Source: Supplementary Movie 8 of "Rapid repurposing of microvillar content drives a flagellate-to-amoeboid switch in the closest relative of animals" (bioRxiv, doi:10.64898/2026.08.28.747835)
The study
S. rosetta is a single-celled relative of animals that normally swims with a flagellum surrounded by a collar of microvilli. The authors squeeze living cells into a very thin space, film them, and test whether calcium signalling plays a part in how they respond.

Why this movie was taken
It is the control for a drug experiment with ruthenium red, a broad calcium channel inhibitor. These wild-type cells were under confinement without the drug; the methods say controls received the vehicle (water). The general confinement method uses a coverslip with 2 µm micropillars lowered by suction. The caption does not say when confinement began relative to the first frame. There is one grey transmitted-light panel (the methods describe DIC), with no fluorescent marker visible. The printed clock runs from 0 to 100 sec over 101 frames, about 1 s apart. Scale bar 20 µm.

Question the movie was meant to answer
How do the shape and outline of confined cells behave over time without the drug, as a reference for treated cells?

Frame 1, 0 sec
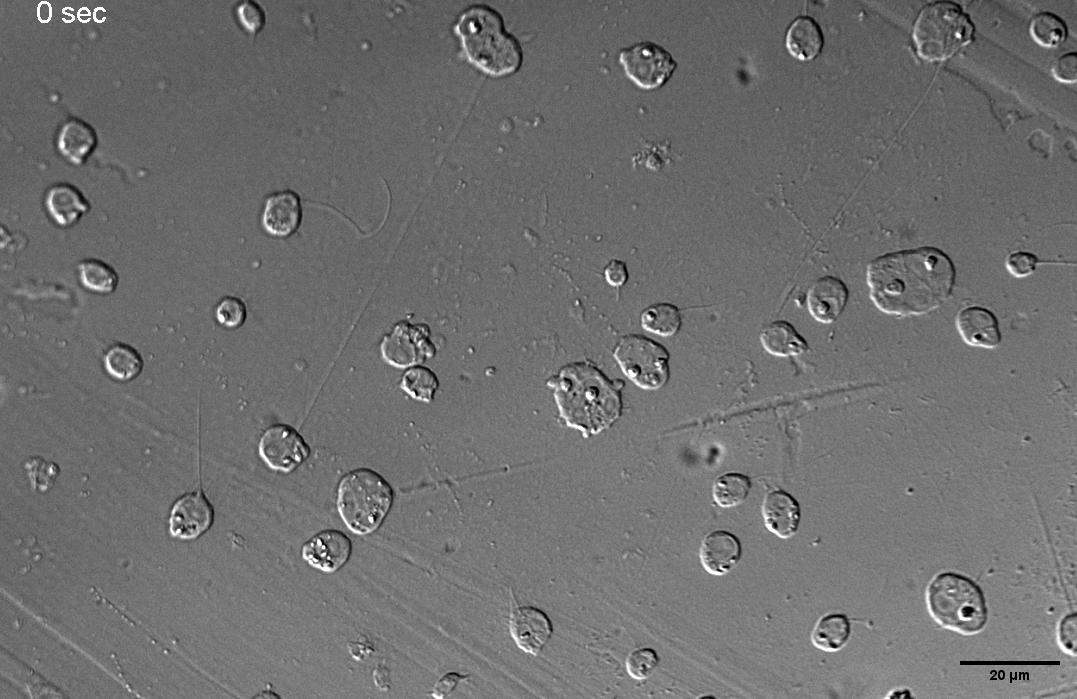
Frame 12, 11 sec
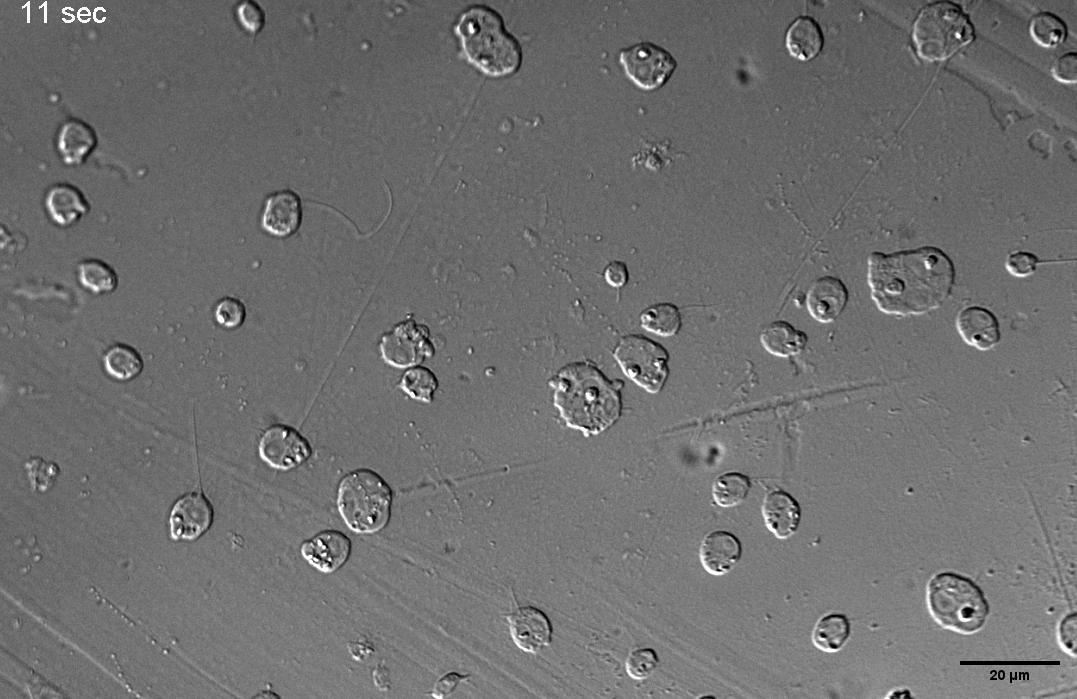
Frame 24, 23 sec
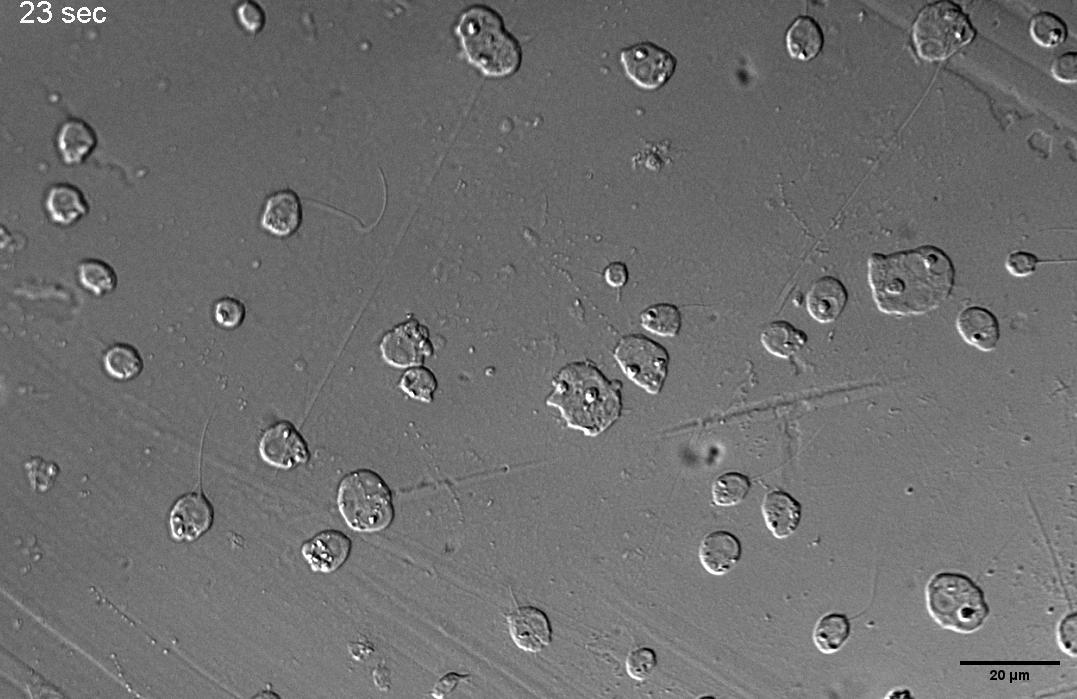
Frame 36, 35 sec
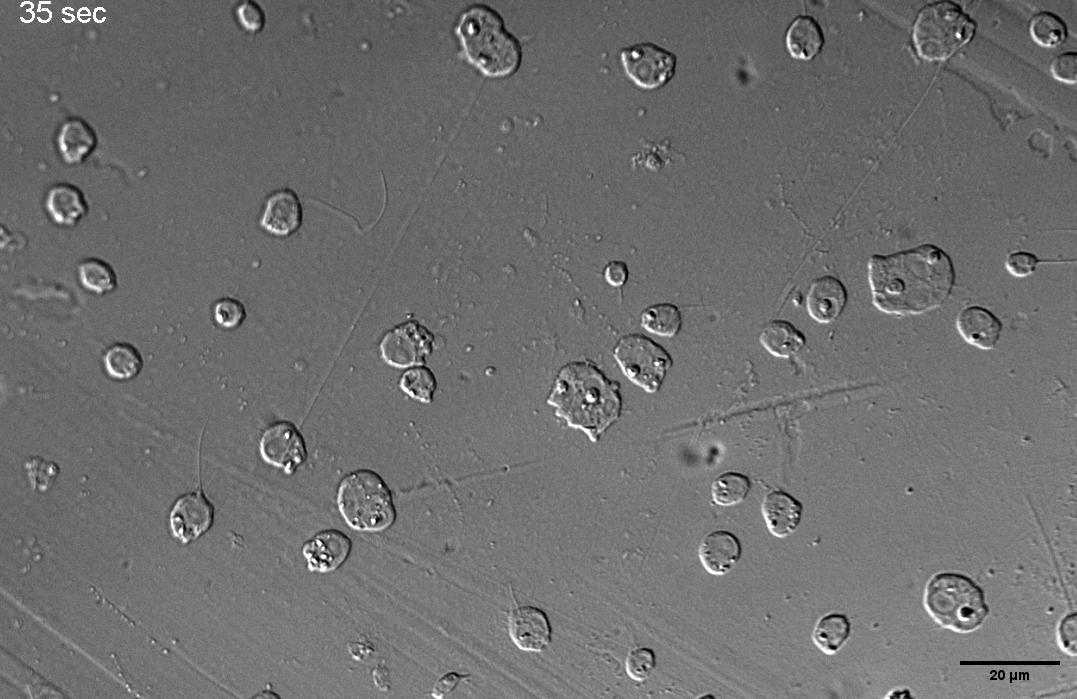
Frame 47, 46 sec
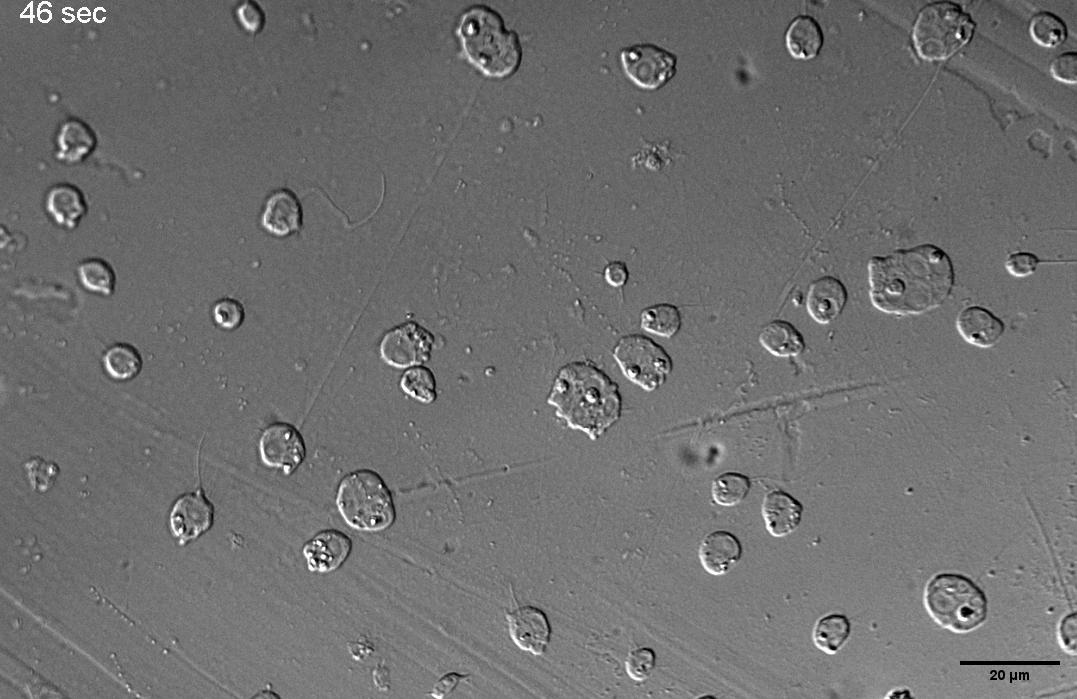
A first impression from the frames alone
Lobes form repeatedly at the pole away from the flagellum or collar remnants. Seen: the lower-left cell makes lobes almost only opposite its flagellum. The cell at the base of the long line keeps fine bristles on one side, and its lobes come and go on the opposite side. The bottom cell seems to taper away from its bristled end. Refractile granules lie on the lobed side in the first two. Known: choanoflagellates have an apical flagellum and collar, with food vacuoles usually toward the basal end. Inference: bleb sites may inherit apical-basal polarity, perhaps because collar actin or microtubules reinforce the apical membrane, or because contractile cortex builds basally. The sample is only two or three cells.

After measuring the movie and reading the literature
Squeezed choanoflagellates bulge mainly away from the collar
In the few squeezed choanoflagellates that could be scored, bulges of the cell body came mostly from the side away from the flagellum and collar, though some also formed at the collar or flagellar base, and why this happens was not tested.

What is missing comes first. The weak population measure does not separate control from drug-treated cells, poles were not scored blind, and no cause could be tested.

Choanoflagellates have an apical flagellum and collar. The first reader saw lobes on the opposite side in two or three confined cells. In the pixels, 4 of 5 excursions in cell A and 7 of 8 in cell B were at least 90° from the pole, but only 2 of 6 in cell C, where four lay at the collar base (images). The field barely moves. Over 11 scored cells, 14 of 22 excursions were basal, one lateral-apical and seven at the base. Away from the base the score is 14 of 15, but all from four cells; seven cells had none. The base events include a real bulb at A's flagellum, so 'almost only opposite' is too strong.

Thirteen cells have a pole that can be placed. Their basal edge was more variable in 12 of 13 (ratio 1.42) and basal band intensity in 11 of 13 (1.33). This falls to 8 of 10 without A, B and C, and two cells have band ratios below 1. Four ruthenium-red cells gave similar band ratios (1.0-1.3) and edge ratios (0.9-1.8). The weak bias may therefore be granule jitter, and I do not count it as evidence on blebs.

Better evidence comes from the paper's two confined LifeAct movies, where the collar is labelled. In 3 of 3 cells, image change at frames 49-110 was greatest opposite the collar, about two to eleven times the collar sector, with blebs plain by eye. In the Movie 1 cell a lateral-apical bleb was also present at frames 50-78, and at frames 206-218 a large collar-side bleb reversed the pattern. Discarded outline data for one Movie 2 cell ran the other way. Ionomycin-treated unconfined cells look mixed by eye, unmeasured.

The cause is inference. The nucleus fills the smooth side; microvillar actin enters apically; myosin patches are most often basal before confinement. These movies cannot choose.

The passages I read in the source and in the nearest paper (PMC7895527) give no bleb direction. The source scores area change, and its Fig. 1L-M shows one bleb away from the microvilli. Figs 1 and 2 were opened; Figs 3-5 and S1-S6 were not. The 2021 paper calls conserved polarity 'not externally visible'. What remains new is the biased position of blebs in these few early cells.

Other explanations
1. Granule motion on the basal side. For: ruthenium-red cells give nearly the same weak ratios, so this or general basal jitter may explain much of the 13-cell result. Against: lobes cross the outline in A, B and Movies 1-2. As the whole account about 0.15; as the source of the weak bias in non-blebbing cells about 0.5.
2. Passive geometry: the nucleus fills the smooth side, leaving fluid cytoplasm basally. For: its place in A, B and Movies 1-2. Against: Movie 1's late bleb arises on the nucleus side. About 0.35, untested.
3. Apical cortex stiffened by incoming microvillar actin: fits the source text; about 0.3, untested.
4. Basal myosin patches present before confinement; about 0.2, untested.
5. Drift or segmentation artefact: below 0.05 for the large blebs (drift ≤0.35 px; the sector measure uses no outlines). Shear and uneven sampling remain possible for the weak ratios.
6. Selection: a pole can be set only where a flagellum or bristles remain, so early or weak responders dominate. Not excluded.

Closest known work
Nearest, opened: PMC7895527 (Brunet 2021, eLife). Same: S. rosetta blebs under confinement; apical-basal information is said to be conserved in the amoeboid form 'though not externally visible'; myosin patches are most often basal in unconfined cells; the microtubule cage detaches and stays around the nucleus. Left as new: the position of blebs relative to the collar, in the cells counted here. The passages I read give no bleb angle and describe confined cells as first blebbing irregularly; its videos were not examined.
Not opened (search abstracts or openings only): PMC5532237, Dictyostelium bleb sites set by cell geometry and membrane tension; PMC4328143 and PMC13364714, polarised stable or leader blebs in confined animal cells, not tied to an inherited apical pole.

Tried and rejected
Low-threshold outlines swallowed debris and flagella; replaced in a check, with K, P, Q and some unflagellated cells still imperfect. Outlines of Movies 1-2 failed; their edge SDs were discarded because the overlays caught debris, but note that for the Movie 2 left cell they ran against the claim (apical <60° 0.52 µm, >120° 0.36 µm) while for the other two they ran with it (0.82 vs 1.57; 0.22 vs 0.94). The segmentation-free sector measure was chosen after that failure. Ruthenium-red outlines were unreliable in several cells, so no drug event count was made. The poles of two of the four drug cells are uncertain. The long straight line at B was not taken as its flagellum; bristles set its pole.

